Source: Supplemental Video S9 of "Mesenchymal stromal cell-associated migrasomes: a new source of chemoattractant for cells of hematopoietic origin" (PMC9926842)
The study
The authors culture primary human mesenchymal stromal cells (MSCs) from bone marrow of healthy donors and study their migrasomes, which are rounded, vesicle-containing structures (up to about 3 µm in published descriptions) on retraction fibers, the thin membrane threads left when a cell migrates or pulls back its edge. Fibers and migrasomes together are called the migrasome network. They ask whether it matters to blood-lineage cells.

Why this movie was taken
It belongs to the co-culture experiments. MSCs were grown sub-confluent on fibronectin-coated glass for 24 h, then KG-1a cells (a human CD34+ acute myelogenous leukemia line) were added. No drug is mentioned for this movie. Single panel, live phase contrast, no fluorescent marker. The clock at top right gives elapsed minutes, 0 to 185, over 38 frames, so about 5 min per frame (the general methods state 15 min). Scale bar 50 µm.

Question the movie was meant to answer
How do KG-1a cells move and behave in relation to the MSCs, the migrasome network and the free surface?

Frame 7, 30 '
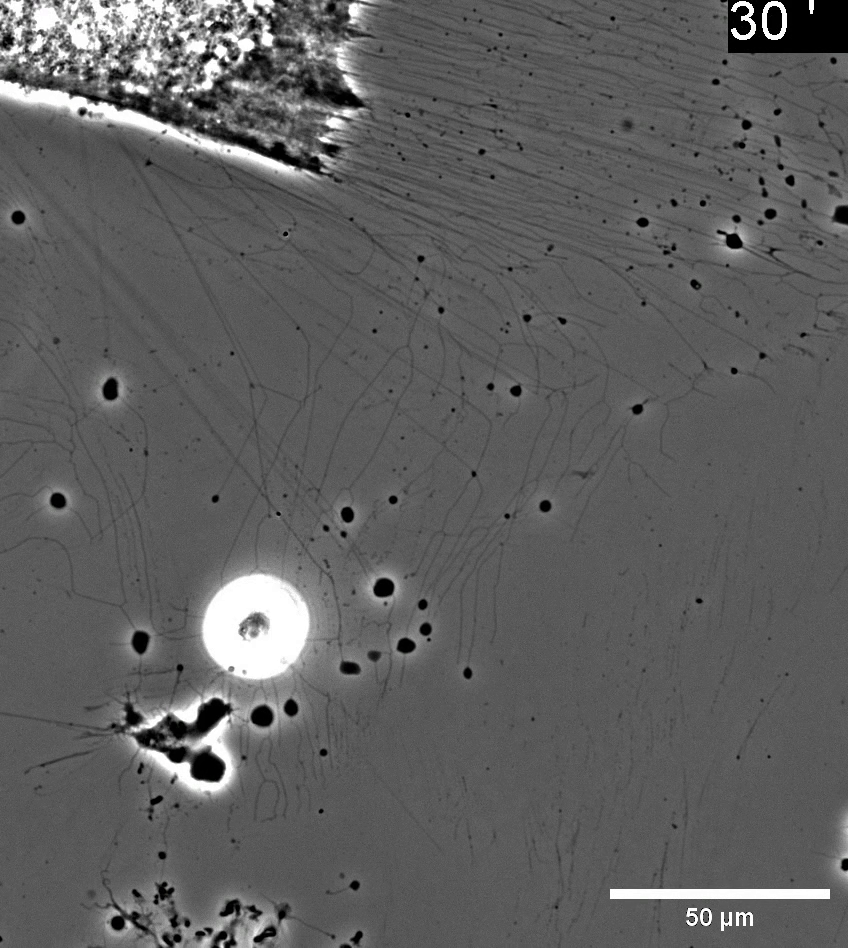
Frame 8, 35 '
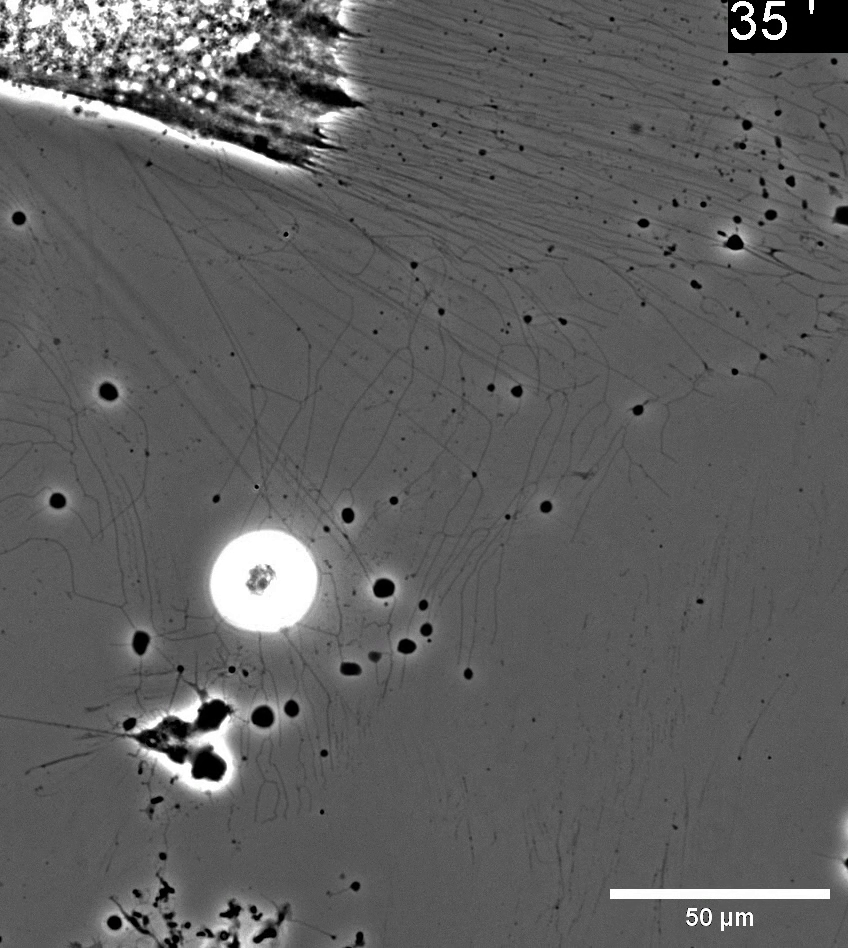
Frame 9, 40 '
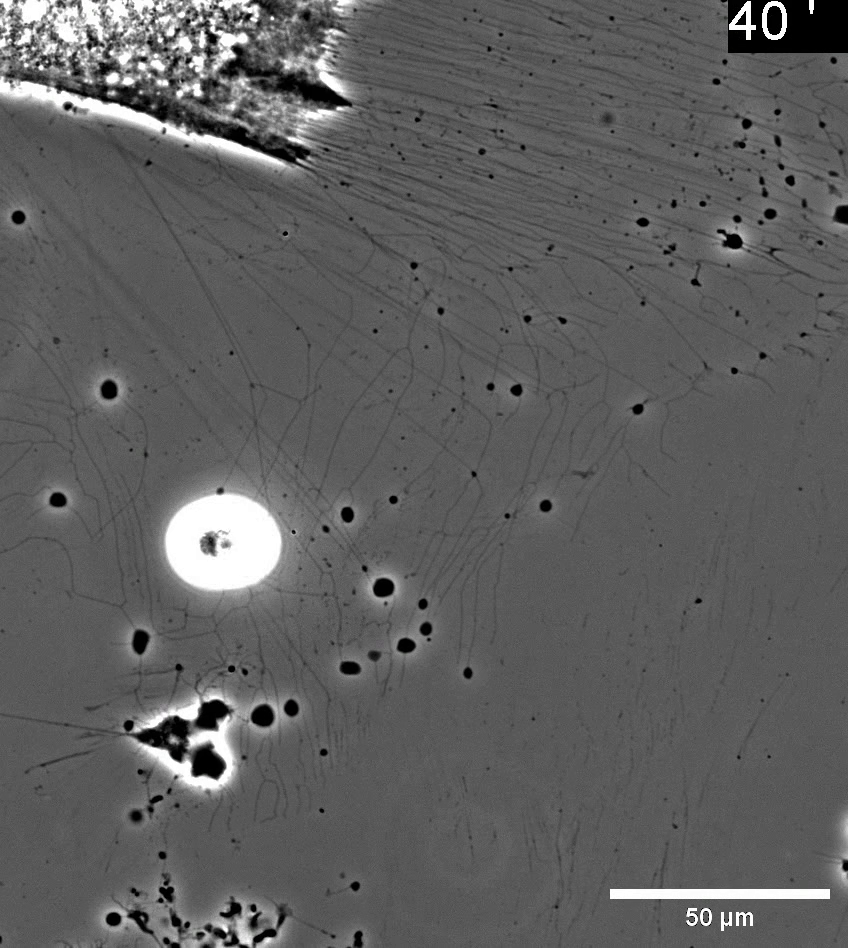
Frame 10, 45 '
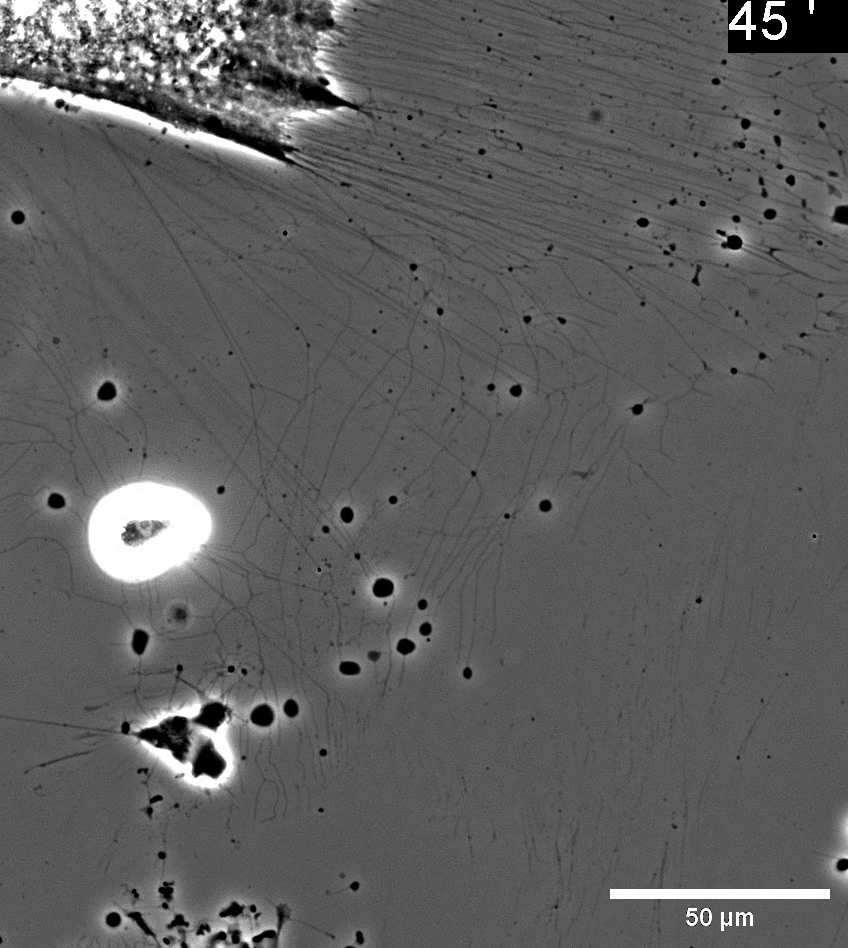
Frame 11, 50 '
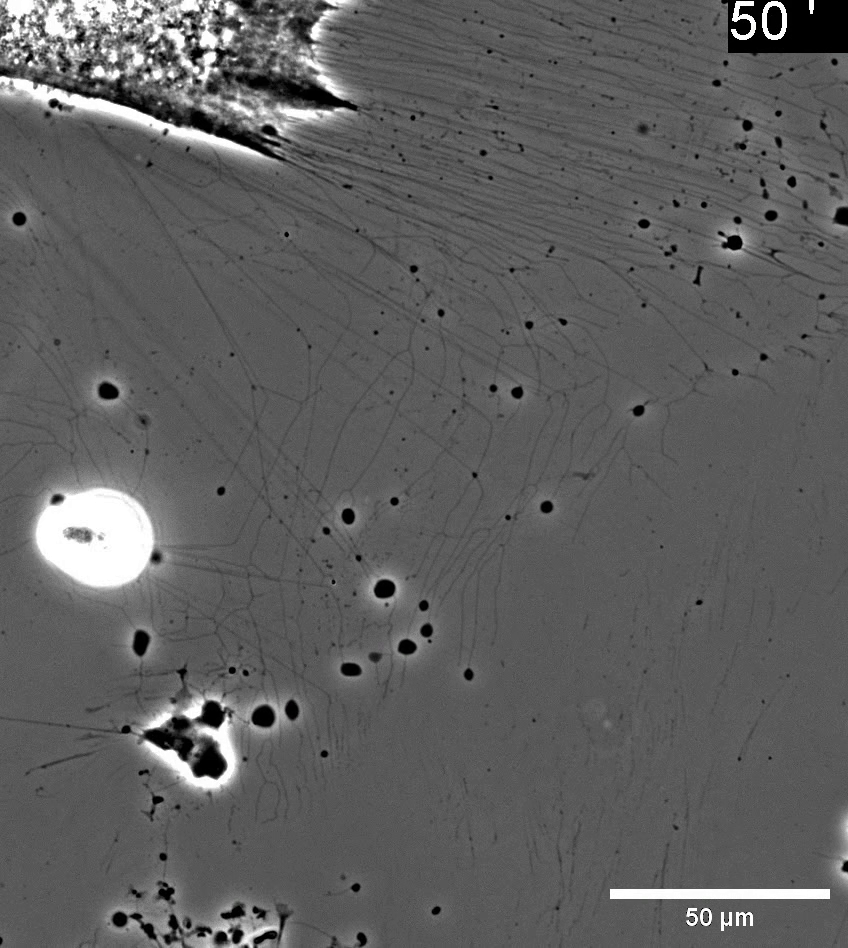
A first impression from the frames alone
A rounded, migrasome-sized body appears to be born on a tether as a lobe withdraws, persists for over two hours, and is contacted again by a later lobe. Seen: no separate rounded body sits on this tether at 0-20 min. The lumpy body pushes a ragged lobe along the tether at 25-30 min. By 35-40 min the lobe has withdrawn and a compact dark body, roughly 2-2.5 µm wide, remains on the fiber. It stays there until about 165 min. At 170-185 min a new dense lobe extends along the same fiber to its position, and the body is no longer clearly separate. Known: migrasomes form by local swelling of retraction fibers. Inference: a lobe retracting along a fiber can leave a migrasome-like body within about 10 min, and the parent cytoplasm may later take it back. The notes mention this body only as something the lobe moved toward. Re-absorption would be unusual, but simple overlap is possible.

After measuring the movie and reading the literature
Lump in thread network leaves a bead behind
In one movie, a restless lump in a stem cell's trail of threads left one 2-micron bead behind when it pulled in an arm, and two hours later another arm reached toward the bead, which then stretched and shrank without fully vanishing.

No label or fast imaging exists for this movie, so fusion, migrasome identity and the absence of a nucleus are untested. Everything below rests on one bead beside one lump.

Among the threads left by a mesenchymal stromal cell lies a dark lump, 99-147 µm2 in dark area, that keeps pushing out and withdrawing lobes. At 0-20 min there is no separate body on its western tether. At 25 min a ragged lobe spreads there; at 30 min it condenses; at 35 min a compact bead 2.8 µm wide remains, tightening to 2.1 µm by 50 min. That is seen. About three lobes were withdrawn during the movie, and only this one left a round bead. The bead stays to 165 min, shrinking no more than unrelated bodies do.

At 170 min a new lobe comes along the same tether. The bead is jerked sideways, becomes a spindle and loses 69 percent of its area in 20 min. Against a simple take-back: one control is flat, another is flat but clipped, and the nearest control halves; the bead is still visible at 185 min; and the space between bead and lobe is at background level. Stretching without fusion explains the end slightly better than return of material. A second body was covered by a lobe at 50-55 min and was not detected at 65-75 min, but it may have been swallowed or dislodged.

The birth differs by eye from ordinary migrasomes, which in S1 begin as dots and grow on bare fibers. Lobe remnant is therefore a safer name than migrasome. No other opened movie (0 of 5) shows the same event. In S8, three of three bodies reached by an advancing cell edge were no longer seen outside it, yet dark spots within the lamella leave overlap possible.

The paper uses this movie for KG-1a migration; Fig. 5H shows the lump unlabelled, and neither the passages read nor the supplement mentions the bead. The nearest work opened describes blebbisomes, lobing fragments that secrete and internalize small vesicles. The lump resembles them but reaches 25.9 µm with its lobes, above their 20 µm limit. Some migrasomes are known to shrink back on their own. What is left as new is one micron-sized bead left by a lobe and recontacted along its tether: a new case of a known kind, with retrieval unproven.

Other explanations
1. Ordinary migrasome swelling on a fiber, coinciding with the lobe. For: neighbour-like size, sits on threads, known biology. Against: 2.8 µm wide at first appearance, then compacts; by eye, S1 bodies start as small dots and grow over tens of minutes (not measured). 0.17.

2. Debris from the medium. For: particles float through other frames. Against: condensing lobe occupies the spot at 25-30 min; bead carries threads. 0.03.

3. Ending: stretching or flattening by a pulled tether, no fusion. For: sideways jerk, spindle shape, gap at background level. Against: darkness falls too, though it is clipped. 0.40.

4. Ending: halo, focus or compression. For: the nearest control halves in the same frames; the lobe has a bright halo. Against: smallR is flat and the bead stays outside the lobe. 0.20.

5. Ending: leak or burst. For: fading. Against: in S8 such bodies become round grey ghosts, not spindles. 0.05.

6. The lump is a dying cell rather than a motile fragment. For: dense, lobed, non-travelling. Against: lobes spread thin and re-extend for 3 h. Not excluded.

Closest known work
Nearest opened: PMC11906356 (keyword passages). Blebbisomes are fragments up to 20 µm without a definable nucleus, motile and blebbing, from normal and cancer cells, present in bone marrow; they secrete and internalize small EVs. Same: lobing fragment, similar size, vesicle exchange. Left as new: one micron-sized bead left on a tether by a lobe and recontacted along it.

PMC12540046 (opened): commentary on the same.

PMC9950420 (opened): some low-TSPAN4 migrasomes grow and then shrink back. Same: reversible bead. Differs: no lobe contact.

PMC11900186 (not opened; abstract): tension-driven bulging at fiber junctions. PMC4773234 (not opened; abstract): mesenchymal precursors project lamellipodia with blebs.

PMC9926842 (source): uptake by KG-1a only.

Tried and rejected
Body present before 25 min: rejected, although a dense knob is part of the lump's tip at 0-5 min. Drift or duplicated frames as cause: rejected, though compression makes some pairs locally near-identical (160 and 165 min). Vanishing at 170 min: a tracker at threshold 70 lost the bead in that frame, but threshold 55 and the crops show it. Shrinkage at 50-165 min as specific: rejected, controls shrink. Proof of a bridge before or after recontact: failed, thread signals lie near background and the gap at 175-185 min is at background. Upper-body areas from 30 min on are contaminated by the adjoining lobe; only its early size and its absence at 65-75 min are used. Not every body near the lump is lost: several neighbours persist throughout.

